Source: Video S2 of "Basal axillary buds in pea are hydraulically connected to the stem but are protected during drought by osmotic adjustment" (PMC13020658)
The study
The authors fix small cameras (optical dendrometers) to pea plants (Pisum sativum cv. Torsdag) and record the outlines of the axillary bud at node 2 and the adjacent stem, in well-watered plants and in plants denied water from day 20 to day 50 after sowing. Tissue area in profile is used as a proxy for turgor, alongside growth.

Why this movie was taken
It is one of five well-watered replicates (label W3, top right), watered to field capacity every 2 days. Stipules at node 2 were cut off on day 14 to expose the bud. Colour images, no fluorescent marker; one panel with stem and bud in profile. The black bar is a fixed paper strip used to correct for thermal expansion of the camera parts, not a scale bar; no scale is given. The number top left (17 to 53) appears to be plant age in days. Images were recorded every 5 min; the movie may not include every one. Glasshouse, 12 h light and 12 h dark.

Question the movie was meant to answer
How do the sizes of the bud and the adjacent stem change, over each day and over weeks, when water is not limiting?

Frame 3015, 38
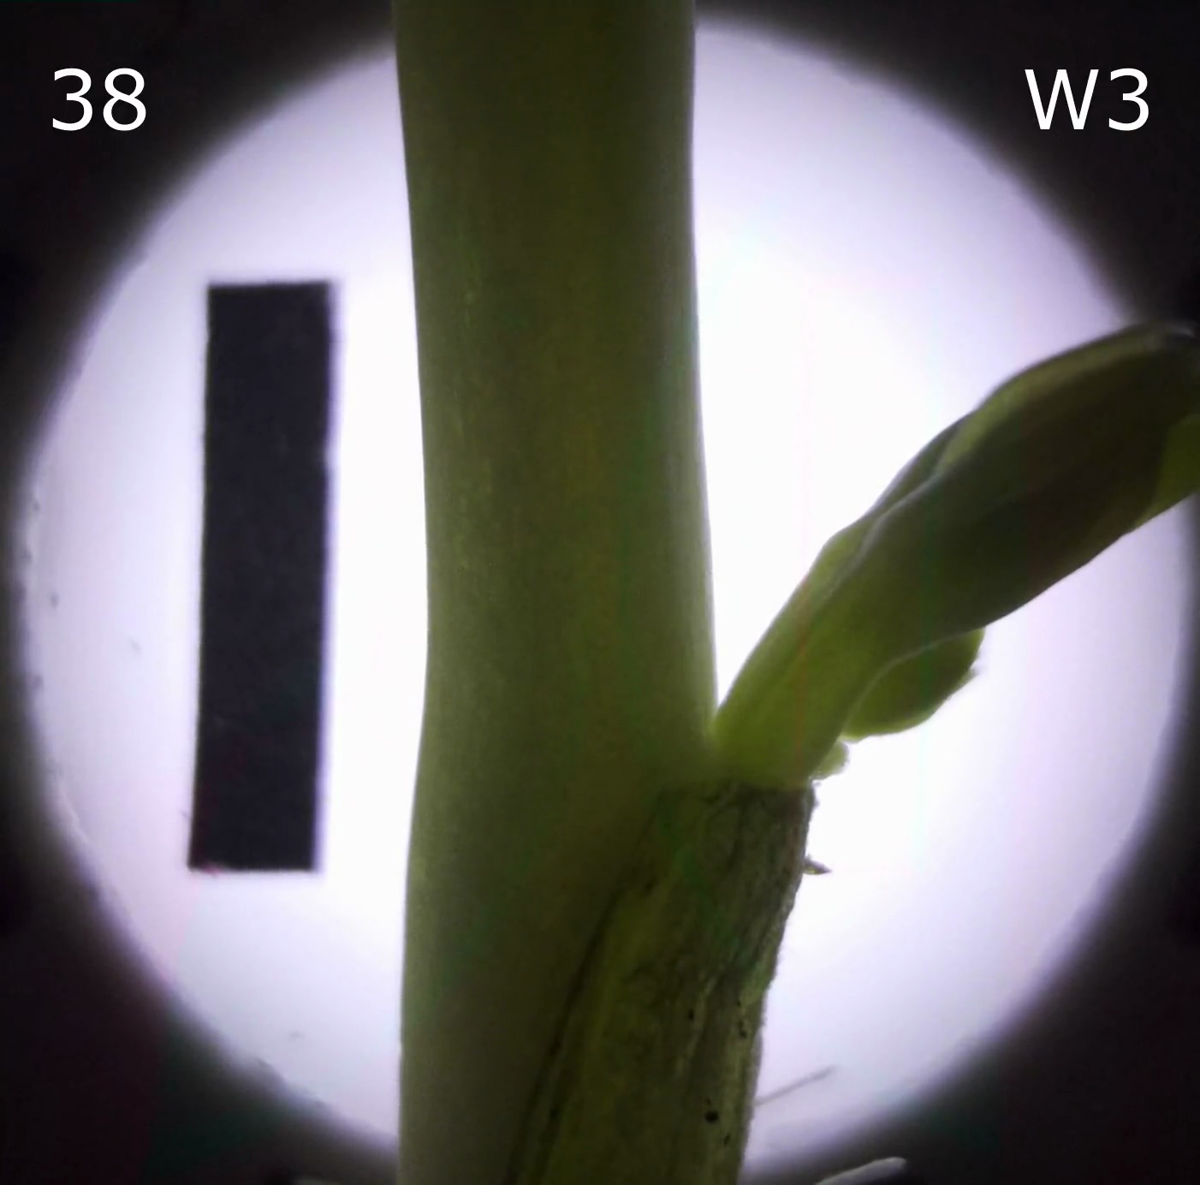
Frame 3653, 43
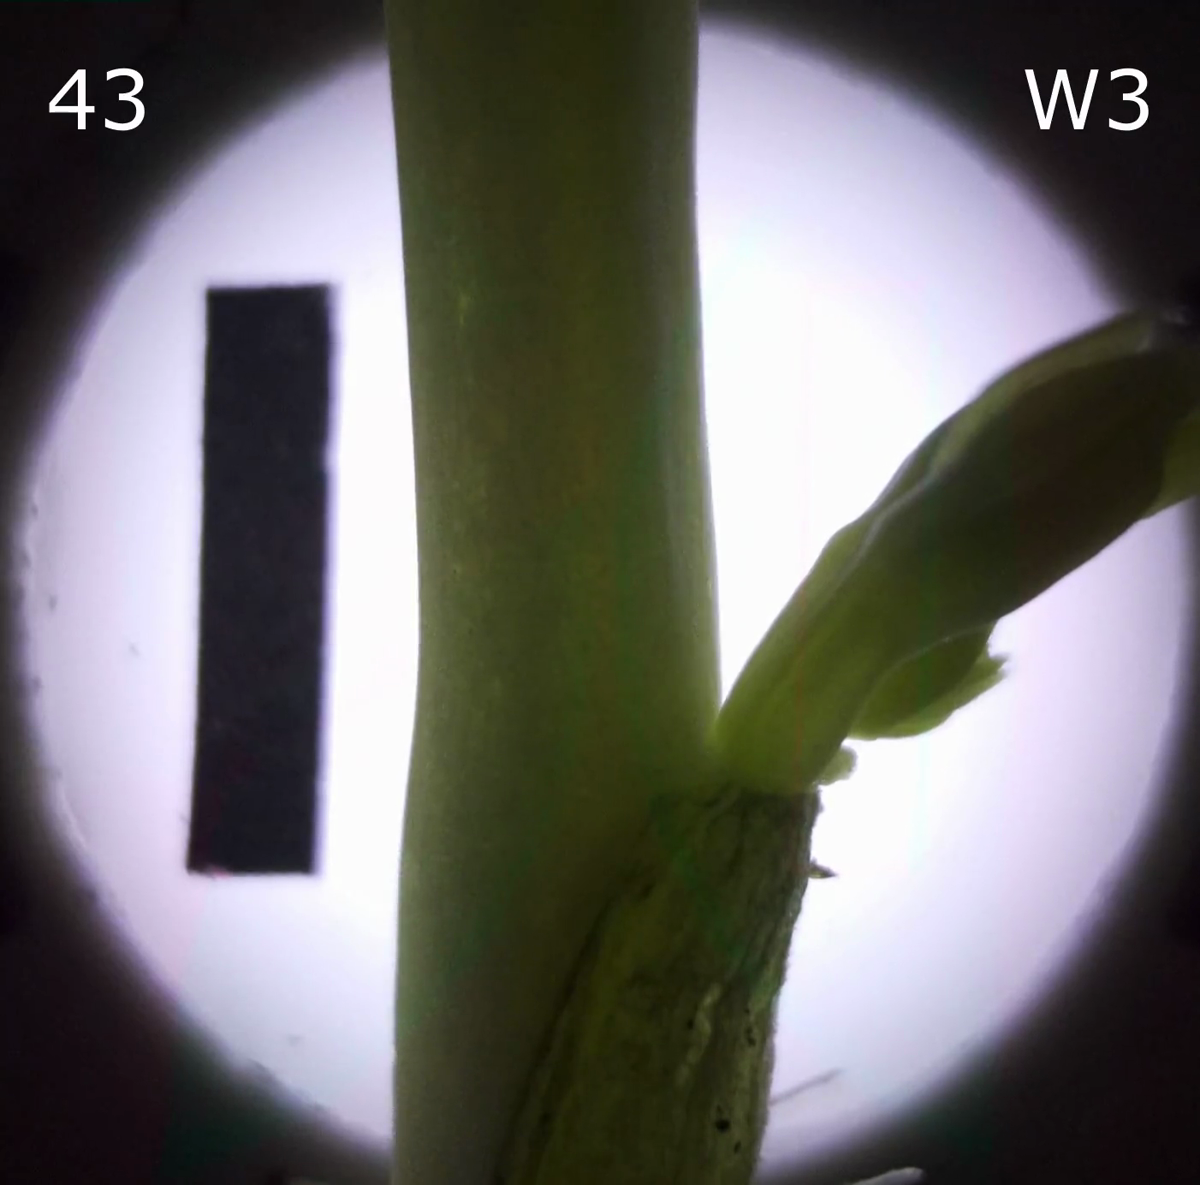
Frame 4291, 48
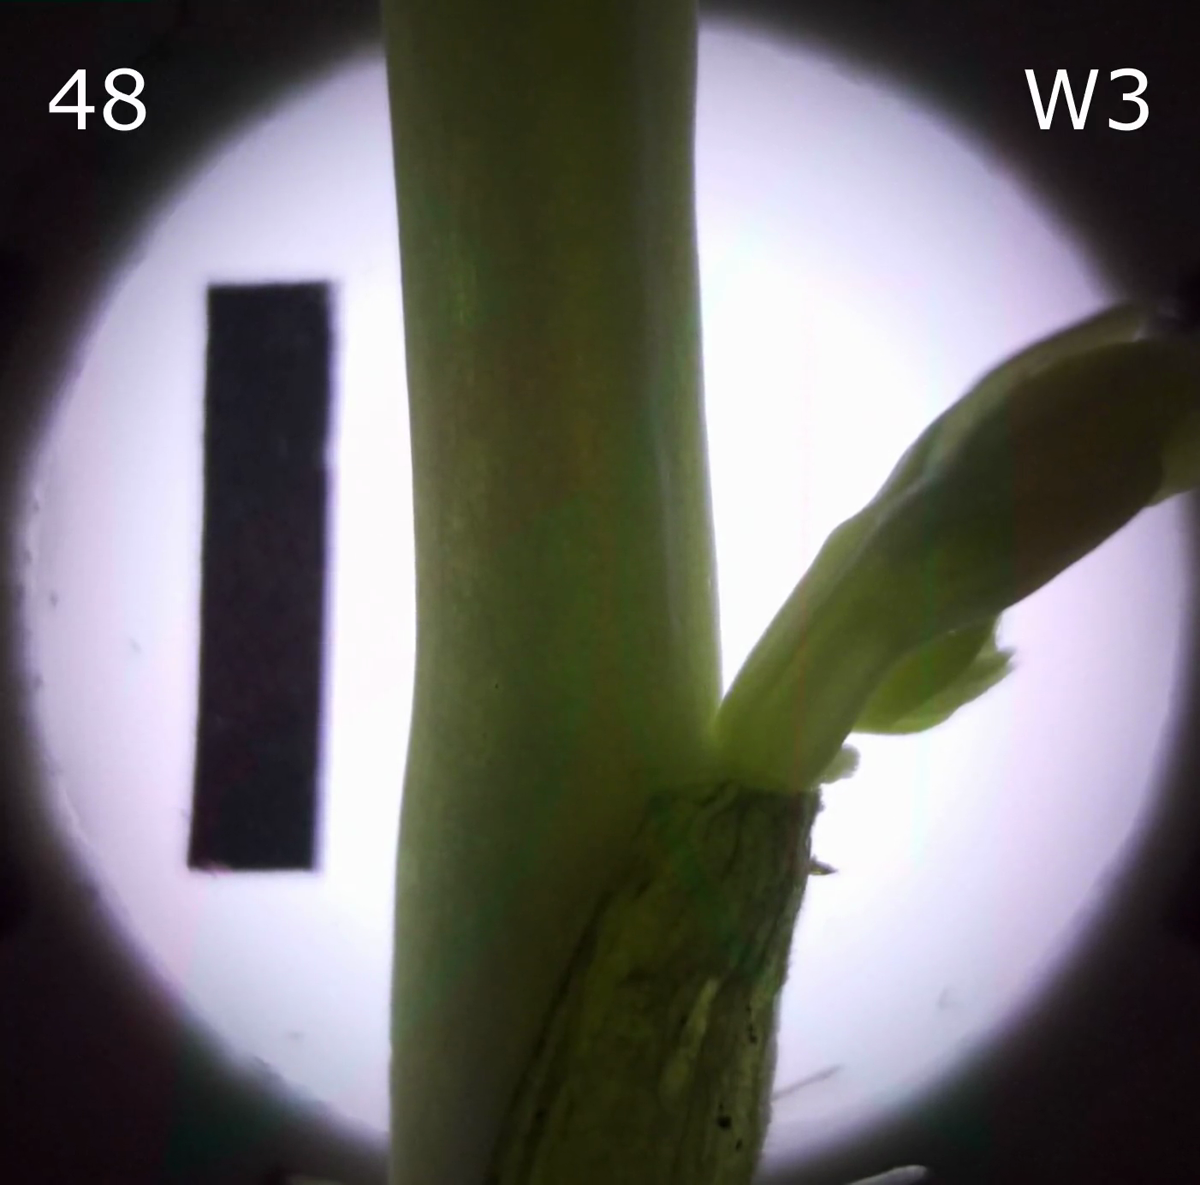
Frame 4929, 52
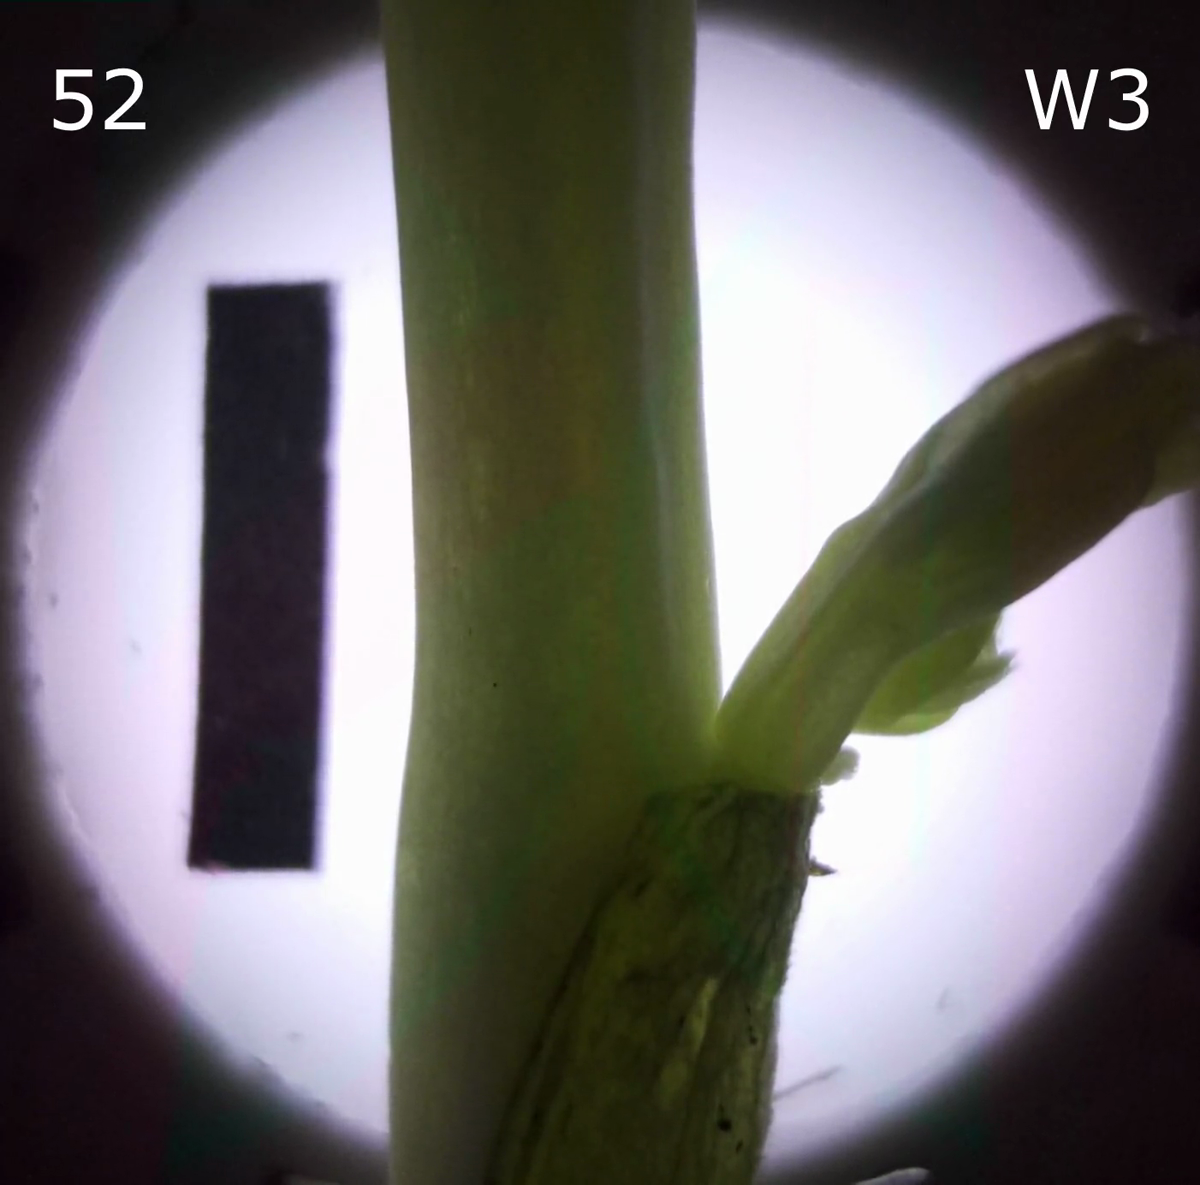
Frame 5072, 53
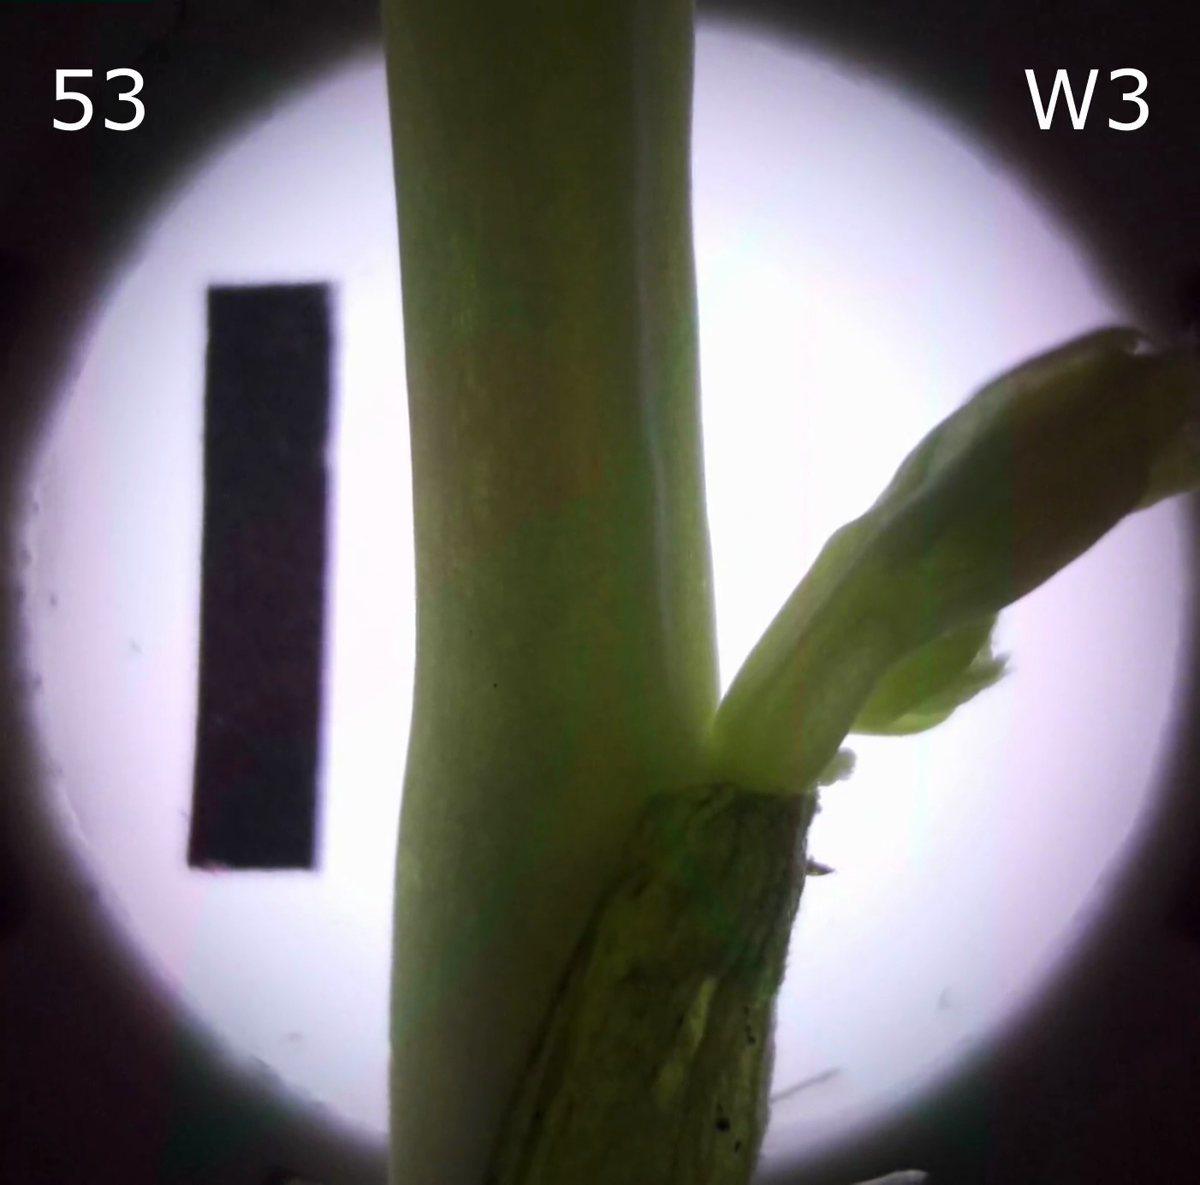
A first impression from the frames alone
Afternoon dips are deeper on alternate days in a plant watered every second day. The notes record leaf thinning of about 3% on days 45, 47 and 49 and 2% on day 51, against 1-2% on the days between, ending with 5-6% on day 53, when the stem also shrinks. The alternation matches the watering interval and appears only once the plant is large. Inference: even the control plants may approach mild daily water deficit on the second day, which matters when they serve as the reference for drought. Alternating weather is a rival explanation.

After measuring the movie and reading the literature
Some control peas shrink more on alternate afternoons
In three of five "well-watered" pea plants the stem and bud shrank on average about one and a half to nearly three times as much on the afternoons of days 45, 47 and 49 as on days 46, 48 and 50, possibly because these plants ran short of water on the second day after watering, which could not be tested.

The cause could not be tested: there is no watering log, pot weight, climate record or shifted-watering plant here. What follows is a confirmed pattern in 3 of 5 control plants, over three cycles, with a preferred but unproven explanation.

A plant drinking from a small pot shrinks a little each afternoon and refills at night. If the pot runs low on the second day, that afternoon should be deeper. In W3 the bud loses 3.1, 2.9 and 2.9% on days 45, 47 and 49, against 1.5, 2.3 and 2.2% on 46, 48 and 50. The stem follows, 1.3-1.7% against 0.8-1.1%. None of 17 earlier windows in W3 alternates as strongly, at three thresholds. Day 51 is not deep, so the claimed alternation ends there; day 53 is a further large dip. In W2 and W4 the day-45 stem dip only slightly exceeds its neighbours.

W2 and W4 repeat the pattern in phase; W1 and W5 do not, and nothing measured explains why. Droughted D1 and D4 do not alternate on days 45-49. Widths recover overnight, as reversible water loss should.

Fine droplets cover W3's stem each mid-morning through days 34-43. Later they appear in 2 of 5 controls on day 46, 1 on 48, 4 on 50, 5 on 51 and 2 on 52, and in none on 45, 47, 49 or 53. But days 44 and 48, with droplets in only 1 of 5, are shallow. Droplets may mean moist soil or humid air, and do not date the watering.

Second-day drying is my preferred cause, at about 55%. An even-day schedule fits the reported drought start on day 20 and rehydration on day 50, but is inferred. Weather is the serious rival: the camera's paper strip suggests warmth on 45, 49 and 53, though not on 47, which still dipped deeply. Droughted plants may have shut stomata, so are weak weather controls. D1 is also deep on day 53.

The paper plots the dips in Fig. 1a (W2-W4) and Fig. 1b (W4 bud) without comment in the text read. Its control water potentials are predawn (Fig. 4a), after refilling. Fig. S1's image was not opened. The paper's slope of 0.102 MPa per 1% area, extrapolated by me, gives roughly 0.1 MPa or less of extra stem deficit.

Stress between waterings in small pots, controls included, is described in potato, and greater daily shrinkage in drying soil in tomato. What is new is only this uncommented case in three pea controls.

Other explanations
A. Alternating weather (humidity, heat, sun), perhaps acting only on plants with high water use: about 30% alone for 45/47/49, about 50% for day 53.
For: the temperature proxy (mean day-night strip width change, 7 cameras) is highest on 45 (0.99), 49 (1.04) and 53 (1.11), against 0.94, 0.79 and 0.84 on 46, 48 and 50. Droplets may themselves record humid mornings. Day 53 is deep in D1. W5, though inside its earlier range, is slightly deeper on 47 and 49 than on 46 and 48.
Against: day 47 has a low proxy (0.80) but the deepest W3 and W4 stem dip of the three. W1, D1 and D4 do not alternate.
Test not possible: no climate log.

B. Drying and weather together: compatible with everything seen; cannot be separated here and is shared between the two estimates above.

C. Camera thermal or threshold artefact, under 5%: survives strip correction, three thresholds/channels, stem and bud separately, and three cameras; the authors' curves show it.

D. Droplets altering the outline, under 5%: droplet days are not the dip days, and deep minima fall at about 13-18 h.

E. Chance, about 5%: three plants in one house share conditions and are not independent, and only three cycles exist.

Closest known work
NEAREST: PMC11208687 (opened): potato in 5 and 20 L pots watered every other day, daily or twice daily; concludes that small pots and infrequent irrigation give drought stress between waterings and warns of unintended drought in controls. Same: idea and interval. Differs: potato, yield and canopy temperature, no continuous record of size.
PMC5291409 (opened): potted tomato; once growth is slow, daily stem shrinkage rises as soil water falls (R2 0.93), but VPD dominates it in well-watered plants. Supports both my explanation and the weather rival.
PMC9467656 (opened): optical dendrometers on well-watered herb, grass and conifer; plants watered daily.
PMC10435262 (abstract only): apple trunks over 7-12-day withholding cycles.
LEFT AS NEW: only the in-phase alternate-day dips in stem and bud of three pea controls over three cycles, already plotted but not commented on; their cause is untested.

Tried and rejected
Clock of 144 frames per day: label changes and strip cycle give 137.
Fixed-box bud area for W3 peaked in the afternoon, opposite to thickness; probably leaf movement or brightness, so replaced. It did not show the alternation clearly and is a measurement against the reading.
Single-frame W3 stem spikes as size change: droplets on the surface.
Droplets as a watering marker: daily on 34-43, on odd day 51, and in only 1 of 5 plants on 44 and 48.
Rank correlation of W3 stem dips on days 44-52 is high with W2 (0.68) and W4 (0.73), middling with W5 (0.47), low with D1 (0.22), none with W1 (-0.13) or D4 (-0.02, unreliable).
Strip length as thermometer: too noisy; width used.
D4 droplet hits at all hours look like a pale-edge error; sampled frames show none. D4 stem remeasured at higher thresholds.
D1 and D4 alternation indices at day 45 are invalid (they span rehydration); daily values compared instead.
W1 bud steps on days 50, 52 and 53 and one W2 point on day 49 are edge jumps.

